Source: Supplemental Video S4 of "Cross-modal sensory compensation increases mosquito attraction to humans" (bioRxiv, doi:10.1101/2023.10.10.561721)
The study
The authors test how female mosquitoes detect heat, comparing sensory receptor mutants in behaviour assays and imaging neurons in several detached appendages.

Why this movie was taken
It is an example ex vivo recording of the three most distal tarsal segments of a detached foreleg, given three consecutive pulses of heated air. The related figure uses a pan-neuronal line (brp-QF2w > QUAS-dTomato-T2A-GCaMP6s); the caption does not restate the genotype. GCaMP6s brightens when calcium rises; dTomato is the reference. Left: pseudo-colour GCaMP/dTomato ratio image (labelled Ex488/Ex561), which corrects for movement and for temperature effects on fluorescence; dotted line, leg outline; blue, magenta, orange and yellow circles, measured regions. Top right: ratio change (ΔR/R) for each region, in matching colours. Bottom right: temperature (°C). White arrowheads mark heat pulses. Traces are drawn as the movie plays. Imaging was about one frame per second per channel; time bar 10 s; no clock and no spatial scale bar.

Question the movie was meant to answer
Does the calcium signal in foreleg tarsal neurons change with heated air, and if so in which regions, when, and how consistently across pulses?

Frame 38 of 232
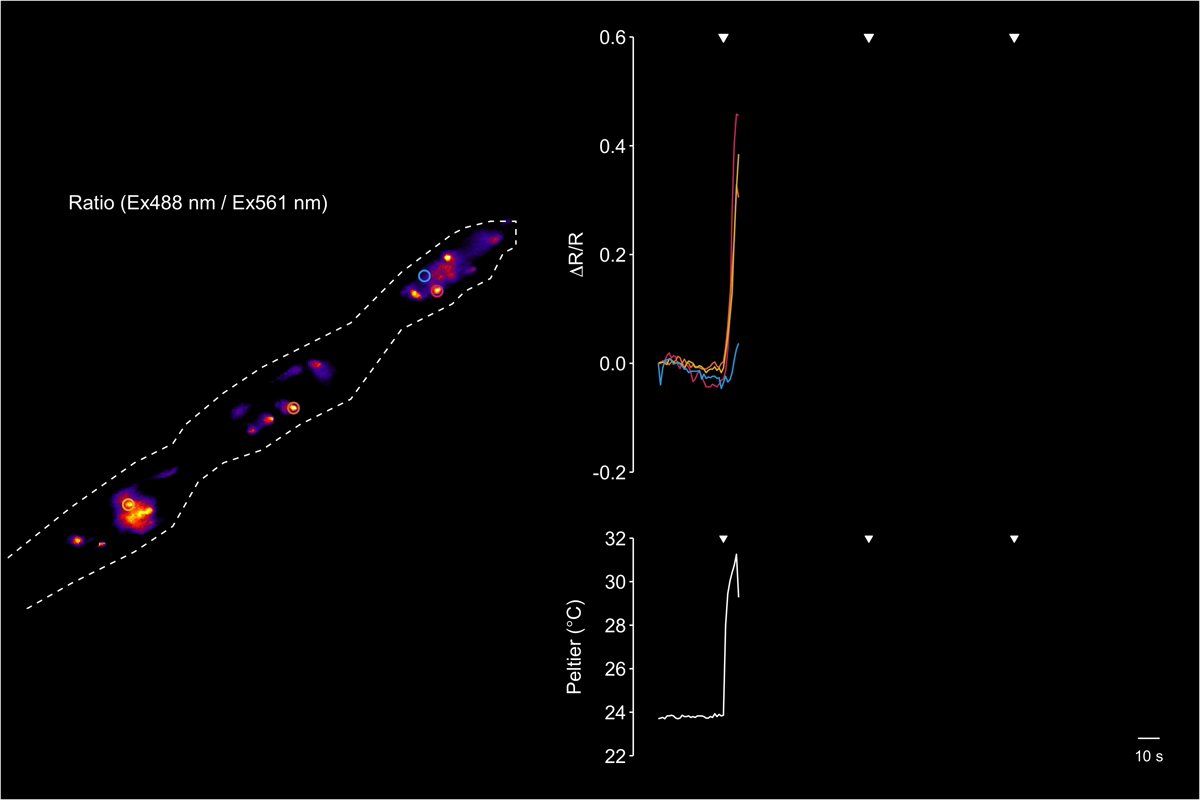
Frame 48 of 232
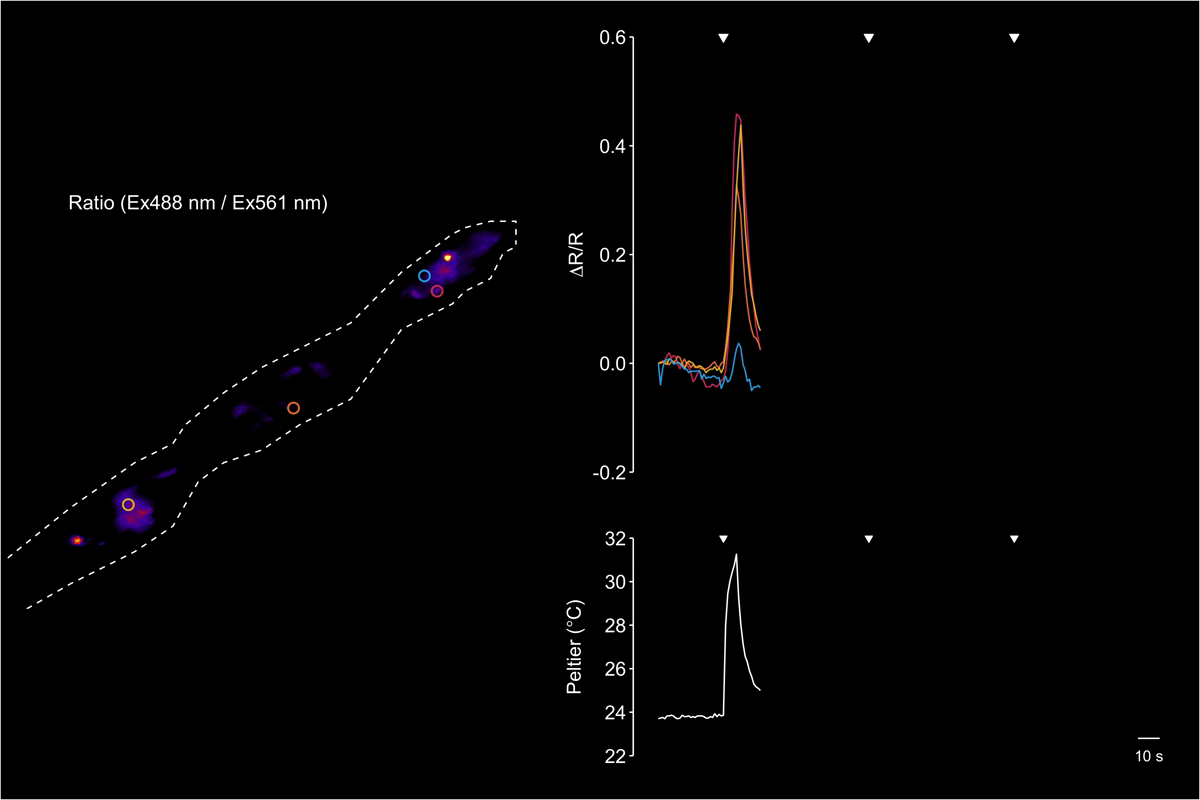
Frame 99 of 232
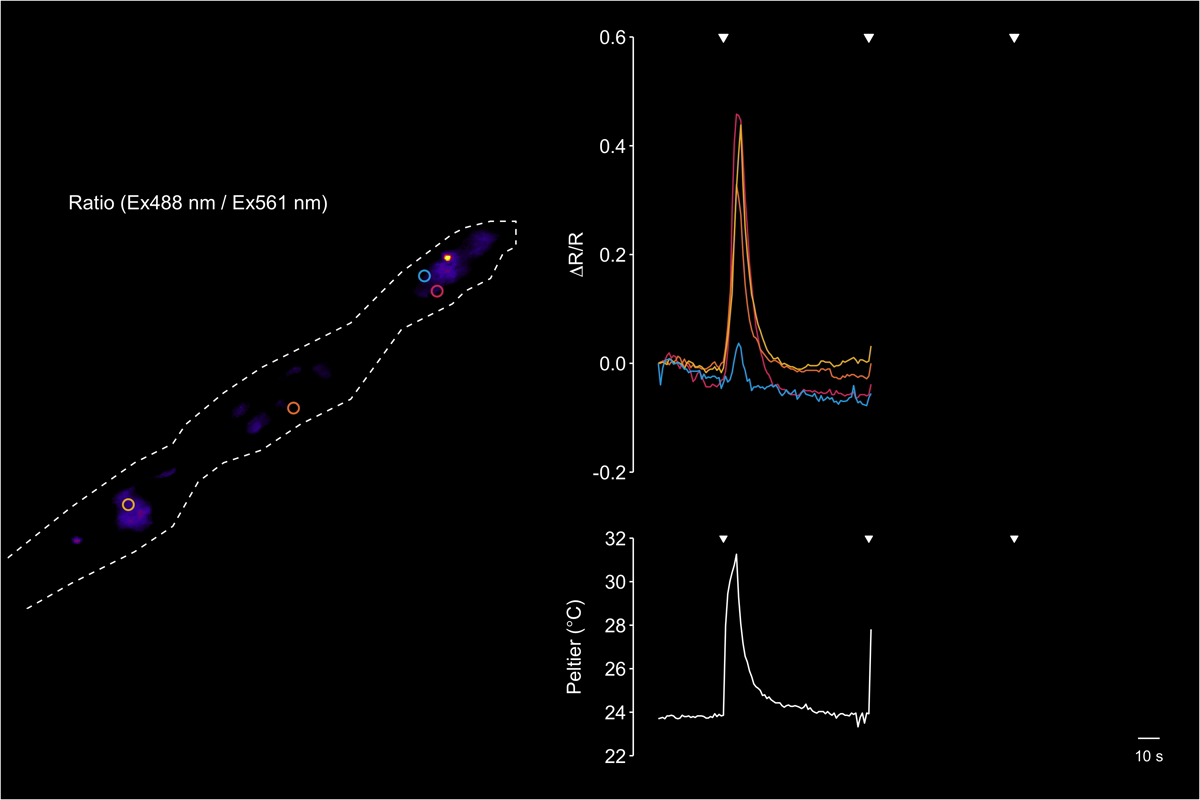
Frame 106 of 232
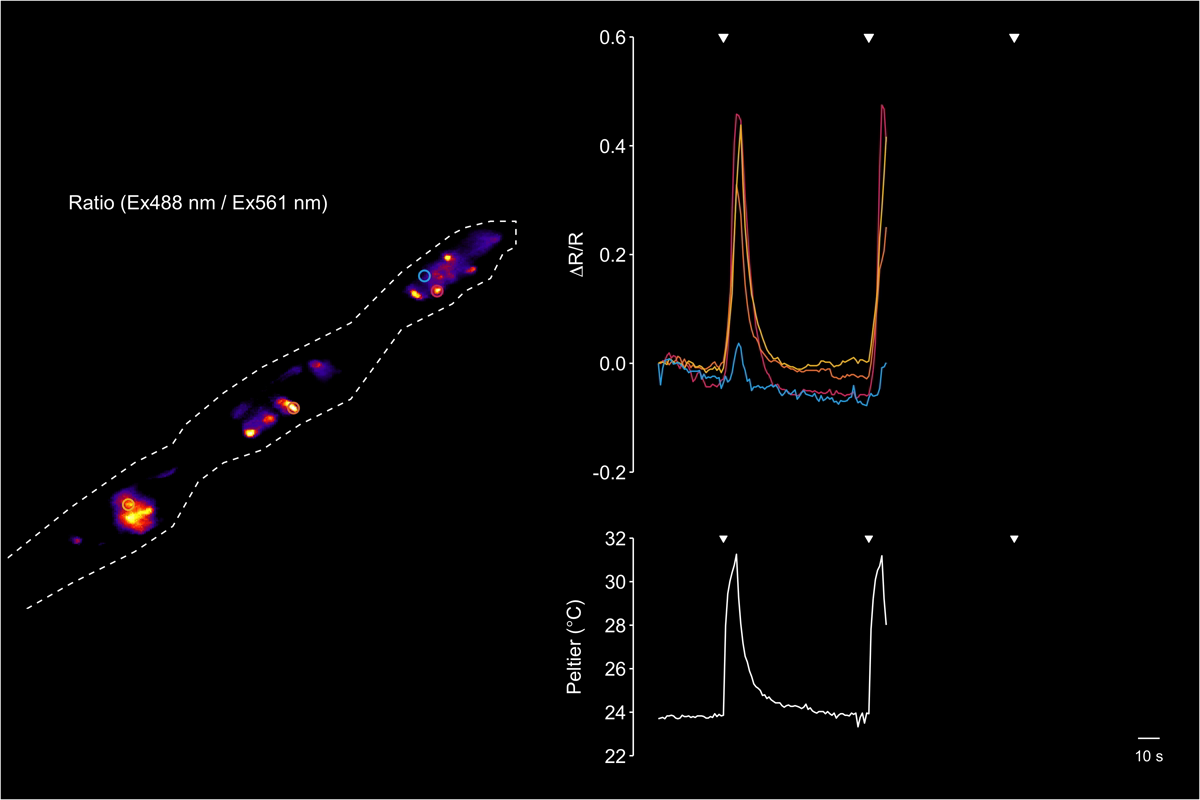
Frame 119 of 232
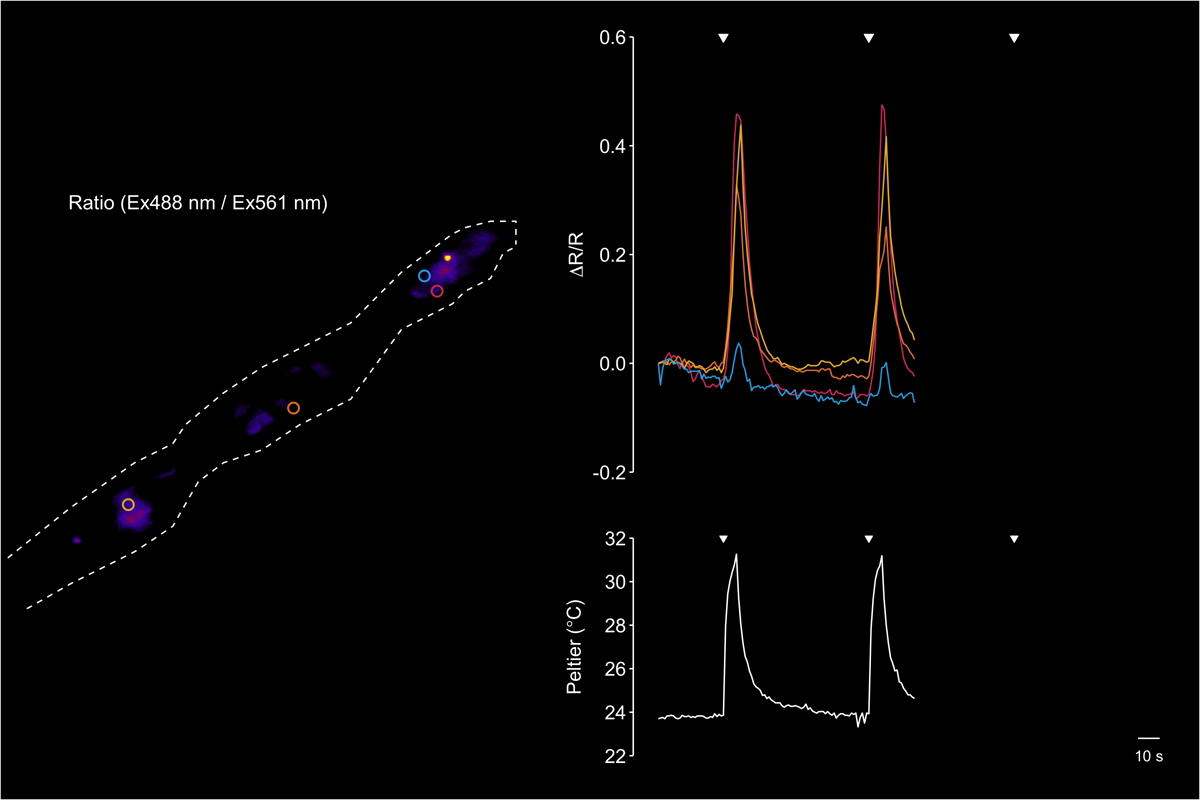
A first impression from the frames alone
A cell brightens at rest between pulses, then becomes one of the strongest heat responders. This spot responds weakly to pulse 1 and is dark by about frames 52-65. It reappears by frame 72, about 34 s after the peak and near 24 °C, and stays raised. At pulse 2 (frames 104-106) it is far brighter than in pulse 1, it clears only partly, and it is vivid again at pulse 3. The order (spontaneous rise in resting calcium, then a larger heat response) suggests a change in cell state, such as warm sensitisation, a depolarised resting potential nearer threshold, or store-dependent priming. The measured neighbour weakens over the same pulses. A focus shift bringing this cell into plane would also raise both its baseline and its peak, so this is one leg and a hypothesis.

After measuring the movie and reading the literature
One leg spot brightens between heat pulses
In one detached mosquito foreleg, a spot of nerve cells slowly brightened while the leg was cool and then looked brighter at the next two heat pulses, but other spots did not follow this rule and the picture alone cannot separate a calcium change from a small shift in focus.

A detached mosquito foreleg was warmed three times while its nerve cells reported calcium. The first reader noticed a middle-segment spot that went dark after the first pulse, lit up again without heat, and then answered later pulses more strongly. Is that real, and was the cell primed?

The deciding test, raw dTomato for this spot, cannot be run: the movie shows only the ratio. Cause is therefore untested.

The sequence itself is seen, in one spot of one leg. The spot was flat at frames 52-63, rose from frame 66 and levelled off by frame 74, about 27-35 s after the first peak, near 24 C. Resting index was 0.9, 10 and 14 before the three pulses and 18 at the end; peaks were 26, 58 and 69. These come from colours, so order is safer than size.

Two descriptions need changing. The first response was not weak everywhere. And 'a cell' is unproven: there are two hot points about 21 pixels apart, and the glow starts at one and later covers both. Black is also not rest: at the orange circle the first 0.1 or so of ratio change is invisible.

Priming predicts that spots whose resting signal rises will then respond more. Of 6 clear resting gains, the response above baseline grew in 2, both in this spot, and in 0 of 4 elsewhere. Across 24 spots the correlation was -0.20. In the authors' traces it grew in 1 of 4 such transitions; yellow climbs at rest while its peaks fall. Against my reading, the magenta trace did rise at rest and then respond more at pulse 3, and absolute peak gain did correlate with resting gain (rho 0.48), though peak includes baseline.

Focus remains a real rival. The hot points moved about 2 pixels between pulses 1 and 2 and widened, while distal spots barely changed. During the step, two neighbours drifted 0.5-0.9 pixel and one brightened. That drift was gradual, without a jump.

The paper does not discuss this spot. Figure 6C shows this leg at one pulse. Supplemental Figure S3 shows other regions with resting rises, a few with the heater off, while the text stresses reproducibility. Rat neurons also keep raised calcium after repeated heat, but later responses there do not grow.

Conclusion: a real brightness sequence in one spot, most likely a local baseline step (about 55%), with focus or overlap next (27%). Priming is not supported.

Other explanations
1. Local tilt, focus shift, or a second overlapping cell coming into view (about 27% as main cause; untested without dTomato).
For: between pulses 1 and 2 the lower-left hot spot's centroid moves about 2 px and the upper-right one about 1.7 px, and bright areas grow (17, 43, 54 and 16, 50, 76 px). Magenta and the distal b spot move about 0.1-0.5 px with stable area (magenta 27, 26, 27). Between frames 55-62 and 74-81 the right blob drifted about 0.9 px and the left blob about 0.5 px, and the left blob brightened. Cells on the other flank of the segment fade over the movie.
Against: neighbour drift is gradual, with no jump at frames 64-74, and the right blob was already drifting after its heat response. The ratio should cancel plain movement. Hot-spot area may just follow brightness. Right-blob and orange hot spots moved under 1 px between pulses 1 and 2.

2. True warm sensitisation, or resting depolarisation that primes this cell (about 13%).
For: the order of events at this spot (1 of 1), and the magenta trace before pulse 3.
Against: 0 of 4 such transitions elsewhere in the picture; the yellow trace. The 'near orange' spot switched on at rest near frame 49, was stronger at pulse 2, then weaker at pulse 3 with most of its rest level kept.

3. Movie or display fault such as spliced frames or global rescaling (about 5%).
Against: the step takes about 10 frames and spots elsewhere go up, down or stay flat.

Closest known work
Nearest opened: PMC9393153 (read in passages), rat heat-sensitive neurons given repeated laser heat. Same: incomplete return to baseline and calcium accumulation between repeated stimuli. Different: mammalian cells in a dish, noxious heat, and later responses were unchanged (short pulses) or fell (long pulses). It cites rapid facilitation of heat-gated currents in rat neurons (not opened).

PMC11691641 (read in passages): the published form of this study; same preparation and heat responses; nothing found on resting rises or priming by an earlier pulse.

PMC3311575 (abstract opening only): brief pre-exposure raises moth responses, in behaviour and central neurons.

PMC11410652 (abstract opening only): Aedes infrared sensing; its opening does not mention repeated leg heating.

What is left as new: one spot in one insect leg where a resting step comes before larger heat responses. No paper found reporting this; the search was not exhaustive.

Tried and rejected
Standard colour maps (inferno, fire and others) did not fit the video colours exactly, so all index values are monotone and approximate. Sub-pixel registration returned zeros for several blobs because of static rings and the black mask, so blob centroids were used. An early glow-centroid measure included an overlay (maximum 255) and was replaced by a masked one. Orange peak values in a check are contaminated by crossing traces; values were read from a check. Global movement or rescaling was judged unlikely because changes elsewhere were smaller and of mixed sign. Not possible here: raw GCaMP and dTomato traces, other focal planes, unheated control for this leg, other legs.

